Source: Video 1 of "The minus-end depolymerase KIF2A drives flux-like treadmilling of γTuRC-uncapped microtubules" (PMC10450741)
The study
The authors use purified proteins on glass, without cells, to test how proteins found at spindle poles (KIF2A, the nucleator γTuRC and a microtubule severing enzyme) act on microtubules and their two ends.

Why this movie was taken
It is part of the first basic test of purified human KIF2A. Microtubules assembled from pig brain tubulin and stabilized with GMPCPP, a slowly hydrolyzed GTP analog, are attached to a passivated glass surface by biotin-NeutrAvidin links. They carry a far-red dye (magenta). 20 nM KIF2A fused to the fluorescent protein mScarlet is present (cyan). The assay buffer contains ATP; no free tubulin is added in this type of assay. The caption mentions no labeling to tell plus from minus ends. Single panel, TIRF microscopy, which images only close to the glass. The printed clock (read as min:s) runs from 00:00 to 20:00 over 241 frames, about 5 s apart. Scale bar 5 µm.

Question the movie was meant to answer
Where does KIF2A bind on stabilized microtubules, and what, if anything, happens to the microtubules and each of their ends over time?

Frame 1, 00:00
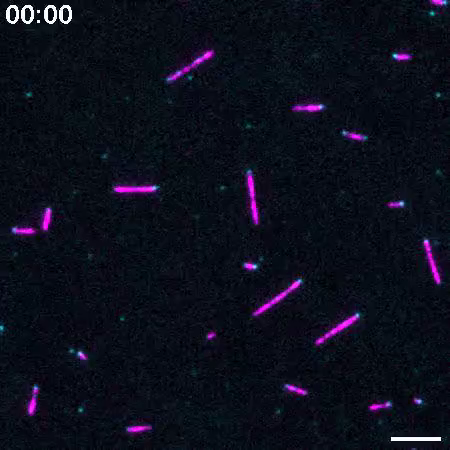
Each filament is a microtubule, a tube of αβ-tubulin dimers with two different ends: β-tubulin exposed at the plus end, α-tubulin at the minus end. GMPCPP keeps the lattice in a GTP-like state, so without free tubulin these filaments should neither grow nor, on their own, lose more than a little length over 20 minutes. KIF2A is a kinesin-13. From other work, this family does not walk; it reaches ends by direct binding or lattice diffusion, bends terminal dimers outward and uses ATP hydrolysis to release tubulin and recycle itself. The biotin links hold the lattice in place, so shortening can be scored separately at each end.

KIF2A is already bound at the start, and mostly at ends: many microtubules, up to about 5 µm long, carry a compact KIF2A spot at one tip while the opposite tip has little or none. A few short ones have signal at both tips, and one long filament also has patches along its lattice. Scattered KIF2A spots away from microtubules are probably protein stuck to glass. This asymmetry suggests that KIF2A distinguishes the two ends, but without polarity marks the frame cannot say which it prefers. A single frame also cannot show whether any tubulin is being lost yet.

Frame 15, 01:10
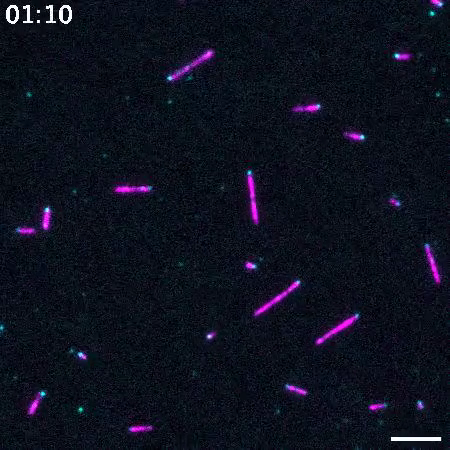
KIF2A is now removing tubulin from the ends it occupies. On several microtubules the KIF2A-bearing tip has retreated by about 0.4-0.6 µm in 70 s, while the opposite tip has moved little or not at all. The KIF2A spot stays on the receding tip, as expected if molecules remain there or are replaced from solution or the lattice as terminal dimers leave. ATP-driven bending and release of those dimers is the probable mechanism, though this movie cannot show it.

Loss is uneven: the long, near-vertical microtubule in the middle keeps its KIF2A spot but has barely shortened, so visible binding does not guarantee rapid disassembly. Perhaps the number of KIF2A molecules or nearby glass links matters.

The asymmetry has sharpened. One short microtubule with KIF2A at both tips now shows it mainly at one, and some nearly bare microtubules have gained a spot at a single tip. Loosely tethered filaments pivot, so their apparent shifts are not all shortening. Which end is favoured remains unmarked.

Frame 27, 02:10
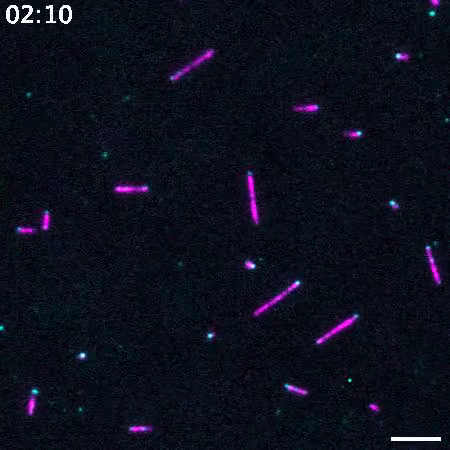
KIF2A keeps removing tubulin mainly from the end it occupies. Several microtubules lose roughly another 0.3 µm there in 60 s while the opposite end holds, most clearly the horizontal one left of centre. Longer neighbours, including the near-vertical one in the middle, hardly shorten, so the rate still varies between filaments.

The shortest microtubules are nearing their end. One at lower left has shrunk to a spot in which tubulin and KIF2A overlap, so its two ends can no longer be told apart. A tiny remnant at lower right still holds about two thirds of its tubulin signal at 02:05 and has lost it, together with its KIF2A, by 02:10. Losing both at once, with that much lattice left, points to the remnant coming off the glass rather than being dismantled to the last dimer.

KIF2A at individual tips brightens and dims within 10 s or so without a matching jump in length. Exchange of a few molecules at the end could explain this, as could a loosely held tip moving in the thin TIRF field. The bottom-left microtubule has mostly pivoted, losing little length.

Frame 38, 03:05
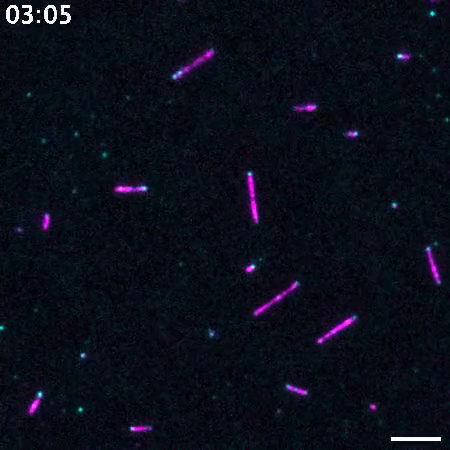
KIF2A keeps taking tubulin slowly from the ends it occupies. Several short microtubules lose about 0.2-0.35 µm there in 55 s while the other end holds. Among the long ones, the upper filament also loses about 0.3 µm at its KIF2A tip, whereas the middle and diagonal ones barely change. The smallest remnants are running out of tubulin: one at right is now little more than a KIF2A spot, and two at lower left and lower centre have dimmed. Whether that leftover KIF2A sits on a last bit of lattice or on glass is unclear.

One short microtubule at the left edge breaks the pattern. Its KIF2A-bearing tip stays put while about 1 µm of lattice on the *bare* side fades within 20 s, far faster than disassembly elsewhere. The bare part probably tilted out of the thin TIRF field or broke off, so I would not count this as opposite-end depolymerization. Its remaining spot is faint by 03:05.

On the long upper microtubule, a second KIF2A patch sits just behind the tip. It has kept its place on the lattice since soon after 01:00 while the shrinking tip has come closer, so here the tip approaches the patch and no KIF2A is seen moving from the patch to the tip.

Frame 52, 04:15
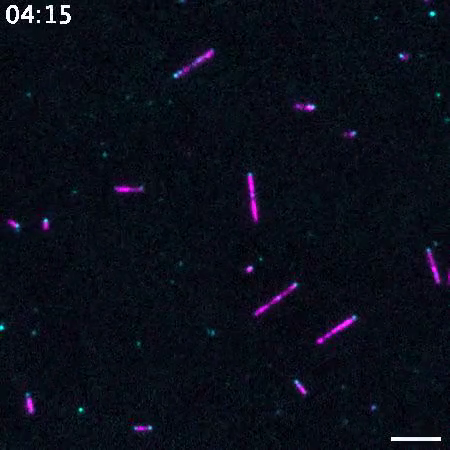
KIF2A keeps removing tubulin from the end it occupies, and the shortest microtubules are running out. The short one at left loses about 0.5 µm there in 70 s and the horizontal one left of centre about 0.2-0.3 µm, while their other ends hold. The small one near the centre shrinks to a spot. Longer filaments lose 0.2 µm or less.

The left-edge microtubule settles the earlier doubt: by 03:10 its lattice is back but points the other way from its KIF2A-bearing tip, so the bare part had swung out of the TIRF field about that tip rather than broken off or depolymerized.

Two remnants, at lower left and right, vanish by 03:15. Each still had clear tubulin signal just before and lost tubulin and KIF2A together within about 5 s, so they probably came off the glass. The lower-centre one has lost nearly all its tubulin but keeps weak KIF2A, perhaps held by glass.

The bottom microtubule now carries KIF2A at both tips, yet only the originally marked one has retreated, by about 0.4 µm. Binding at the second tip may be too brief or too sparse to act, or that end may resist removal.

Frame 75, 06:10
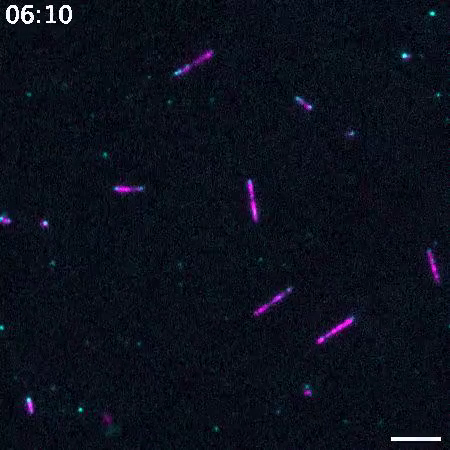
KIF2A is now shortening some of the long microtubules that had resisted. The near-vertical one in the middle and the diagonal one below it each lose about 0.6-0.7 µm at the KIF2A-bearing tip in 115 s, while their opposite tips hold. The middle one loses most of this after 05:30, so its earlier resistance was more like a pause than permanent stability. The long upper filament and the horizontal one left of centre still barely shorten.

Short microtubules keep running out of tubulin. The one at left shrinks to a spot where tubulin and KIF2A overlap, the lower-right one becomes a tumbling remnant, and the central remnant vanishes between 05:10 and 05:30. The bottom filament probably detached, since a blurred tubulin-KIF2A pair appears nearby as it disappears.

End occupancy is not strictly one-sided. On a short, pivoting upper-right microtubule KIF2A flickers at the tip it has marked from the start and gathers at the other tip by 06:10, so both ends carry it then, while the marked end goes on shortening. A loose microtubule drifting past, probably untethered, carries KIF2A at one tip at 05:30, so glass links are probably not needed for one-ended binding.

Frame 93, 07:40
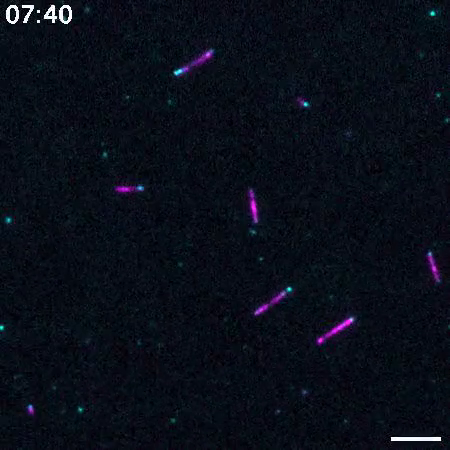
KIF2A keeps removing tubulin from one end, but how much of it sits there does not predict the speed. The middle microtubule loses about 1 µm at its KIF2A-marked tip in 90 s, its fastest stretch so far, while that tip carries only weak KIF2A and the other end holds. On the long upper filament the retreating tip has come up to the KIF2A patch that was fixed on its lattice; bright KIF2A gathers there, yet the filament does not measurably shorten. This weakens my earlier guess that molecule number sets the rate; glass links near the tip, a lattice fault at the patch or inactive motors may stall disassembly.

The lower-left microtubule also loses about 0.6 µm at the KIF2A-bearing end only. The short upper-right one carries KIF2A at both tips until about 07:10, then mainly at the tip it has marked since the start, which is also the one still retreating.

Several remnants disappear, finished or detached. At the left edge, tubulin and KIF2A share one spot by about 07:10; by 07:40 nearly all the tubulin has gone while KIF2A stays bright in the same place. There the motor outlasts most of its lattice, held either by a few last dimers or by glass.

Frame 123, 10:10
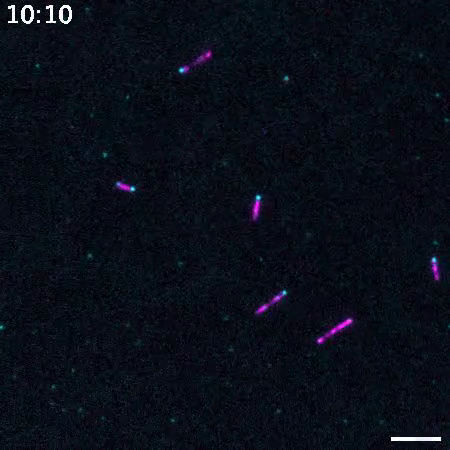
KIF2A now shortens nearly every remaining microtubule, still mostly from one end. The horizontal one left of centre, stalled since about 04:15 with a dim KIF2A tip, loses about 1 µm in 150 s once that tip brightens near 07:45. The middle, right-edge and diagonal ones lose about 0.7-0.9 µm, and their opposite tips shift by 0.2 µm or less, close to the measuring limit. The long upper filament, stalled at 07:40, has also retreated by about 0.5 µm as its bright patch reduced to a single tip spot, so its stall was temporary too.

The lower-right filament loses only 0.1-0.2 µm at its KIF2A-marked upper-right tip, and nearly all of that before about 08:30. The spot there, bright around 07:40, fades near 10:00, after about 0.8 µm of slow retreat at that tip since the start. Occupancy alone does not set the rate: the middle microtubule now shortens more slowly than before despite brighter KIF2A, which comes and goes at its tip.

KIF2A also stays at an opposite tip: on the upper filament it is present there from about 07:35 to 10:05, yet that end loses 0.1 µm or less. The lower-left remnant disappears by 08:55, and the upper-right one shrinks to a spot and then leaves its site, either finished or detached.

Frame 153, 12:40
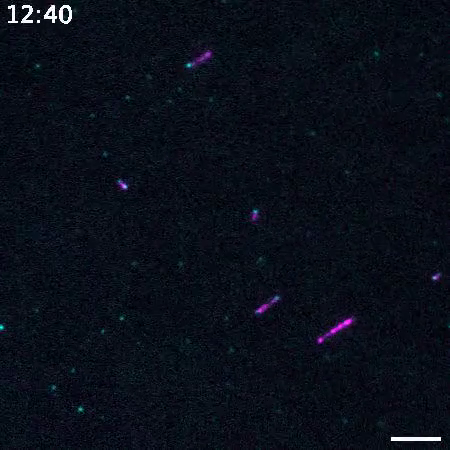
KIF2A keeps stripping tubulin from one end of each microtubule it occupies. The middle microtubule loses about 1.4 µm at its KIF2A-bearing tip in 150 s, hardly moving until 10:35 and then retreating steadily at about 0.6 µm/min. The diagonal and upper filaments each lose about 0.8-0.9 µm at theirs. In all three the opposite tip stays within about 0.1 µm. On the upper filament, KIF2A reaches that opposite tip at 11:50 and is gone by 12:15 without measurable loss, so a brief visit is not enough, or that end resists removal.

The lower-right filament is the nearest thing to an internal control: with its earlier tip spot gone, KIF2A touches its lattice only weakly and neither end retreats measurably. This fits the motor, rather than lattice instability, as the cause of loss elsewhere. It is not proof, because that filament had almost stopped shortening a minute or more before the spot faded, so a glass link may also hold its end.

The right-edge and left-of-centre microtubules are now about 1 µm or less. Both swing to new orientations, probably because few glass links remain, so their ends can no longer be scored reliably.

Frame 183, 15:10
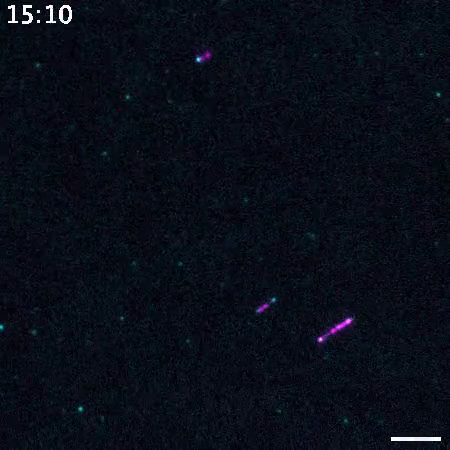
KIF2A finishes off the three shortest microtubules and keeps shortening two others from the same ends as before. On the left-of-centre and right-edge remnants tubulin falls several-fold between about 12:50 and 13:30 while KIF2A stays bright, as expected if most of the lattice is dismantled under the motor. What is left of both signals then goes almost together, by 13:35 and 13:45, so the last dimers may leave with the motor or the remnant may let go of the glass. The middle remnant shrinks to a shared spot by 13:05 and still holds tubulin and bright KIF2A at 13:25; both are gone by 13:30, so detachment is likelier there.

The upper filament loses about 1.1 µm at its KIF2A-bearing tip in 150 s, the diagonal one only about 0.4 µm despite a bright tip spot from 13:30 to 14:20. Opposite tips stay within about 0.1-0.2 µm, even though KIF2A visits the upper filament's at 13:30 and lingers weakly at the diagonal's. That probably reflects poor removal there.

KIF2A returns to the lower-right filament from about 13:30, on and off at both tips, and by 15:10 it is bright at the lower-left one. Neither tip measurably retreats, though tubulin near the lower-left tip has dimmed a little.

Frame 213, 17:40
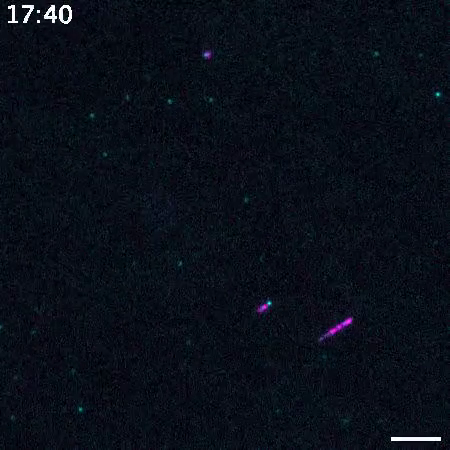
KIF2A keeps dismantling the upper and diagonal microtubules from the ends it has worked on since the start. On the upper one, its spot advances steadily at about 0.4 µm/min, consuming roughly 0.9 µm of lattice until it meets the opposite tip, which has hardly moved. By 17:15 the two ends overlap and can no longer be scored. KIF2A stays bright there until about 16:30 and then dims, perhaps because the remnant offers fewer binding sites.

The diagonal microtubule loses about 0.5 µm at its KIF2A-bearing tip, while the other tip shifts by 0.1 µm or less.

The lower-right filament now changes at the end that had held. KIF2A is bright at its lower-left tip around 15:10-16:00, spreads weakly along the last 1-1.5 µm at about 16:30, then fades. Over the same minutes the tubulin signal at that tip falls to roughly a third, while KIF2A still reports the tip near its old position. Partial loss of protofilaments under KIF2A fits this better than tilting, which should have dimmed both proteins at once; shrinkage of the whole tube is not yet clear.

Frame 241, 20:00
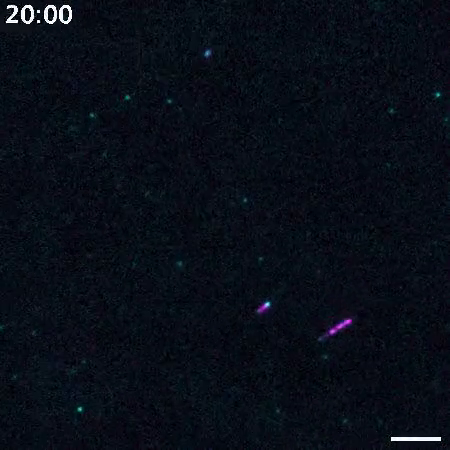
KIF2A has nearly finished the upper microtubule. Its remnant has lost about two thirds of its tubulin signal since 17:40 while KIF2A stays and becomes relatively stronger, as expected if dimers leave before the motor. A small tubulin spot still remains under it at 20:00.

The diagonal microtubule slows further, losing about 0.2-0.3 µm in 140 s despite a persistently bright KIF2A tip. Its other tip holds. A glass link or inactive motors could be slowing removal.

The lower-right filament keeps its bright lattice, but the dimmed stretch at its lower-left end, now about 1.5 µm long, fades a little more. At 20:00 weak KIF2A is back at its very tip, so a thin remainder of the lattice probably still reaches that far. KIF2A returned to the upper-right tip around 18:00 without making it retreat, so this end may be blocked.

Over 20 minutes KIF2A has cleared almost the whole field, mainly from one end per microtubule. Its spindle-pole role makes the minus end a plausible guess, but this movie has no polarity mark and no motor-free or ATP-free control.

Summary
KIF2A, a kinesin-13, dismantles stabilized microtubules by removing tubulin from the ends it occupies, probably by bending terminal dimers outward with ATP energy (known from the family, not visible here). At 00:00 it sits mainly at one tip per microtubule. By 01:10 several marked tips have retreated while opposite tips hold, and the KIF2A spot stays on the receding end. Short microtubules shrink to remnants from about 02:00; some are dismantled almost fully under KIF2A, others lose both signals at once and probably detach. Long ones pause and restart: the middle one speeds up from about 05:30 and is about 1 µm or less by 12:40, and the upper one stalls at about 05:00-08:00, resumes and is nearly gone by 20:00. The diagonal one loses about 4 µm at its KIF2A end over the movie and about 0.5 µm at the other. The lower-right one loses least: about 0.8 µm at its KIF2A-marked tip, nearly all by 08:30, before that spot fades near 10:00. Its other end thins after KIF2A gathers there from 15:10. Only these last two remain as clear filaments at 20:00.

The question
The movie answers this partly. KIF2A binds mostly at ends, usually brighter at one, with some lattice patches (00:00, 03:05, 07:40). The microtubules shorten mainly from that KIF2A-rich end, which is clear on the middle, diagonal and upper filaments when 00:00, 07:40 and 12:40 are compared. The preference is strong but not absolute: opposite ends receive visits and lose about 0.5 µm or less on these filaments. Which end is preferred stays unmarked here. The study's Video 2, captioned as minus-end-selective, shows KIF2A on growing microtubules eroding the seed end opposite the growing one, so the minus end is likely here too. Motor-free and ATP-free controls are still needed to show that KIF2A activity causes the loss.

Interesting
1. *The amount of KIF2A at a tip does not by itself set its speed.* The middle microtubule shortens fast with weak KIF2A (07:40), the upper one stalls where its tip meets a bright, fixed patch, and the diagonal one slows with a bright spot (17:40-20:00). Minute by minute, brightness and speed are nearly unrelated on the diagonal and upper filaments and weakly opposed on the middle one. The horizontal one differs: it stalls with a dim tip and restarts as KIF2A brightens (about 07:45). Glass links, lattice defects or inactive motors could block removal. I am fairly sure of the mismatch, unsure of the cause. Test: vary biotin density and KIF2A concentration, and count molecules per tip.

2. *Some lattices dim unevenly as they shorten.* Tubulin is weak behind the KIF2A tip on the left-of-centre and diagonal microtubules (07:40). At the lower-right one's lower-left tip it falls to about a third between 15:10 and 17:40, after KIF2A gathers there. Protofilaments may be lost unequally; uneven dye, bleaching or tilt could contribute. Moderate to low confidence. Test: label-free interference reflection imaging and electron microscopy of ends.

3. *KIF2A reaches opposite tips without clear rapid loss.* On the upper filament it is present at the opposite tip from about 07:35 to 10:05, and on the bottom one for about 1.5 min from 04:05, with 0.1 µm or less lost. Binding and removal may be separate steps, with one end resisting removal. Moderate confidence, since marked tips also stall for minutes. Test: polarity-marked microtubules, single-molecule dwell times, and ATP versus AMP-PNP.

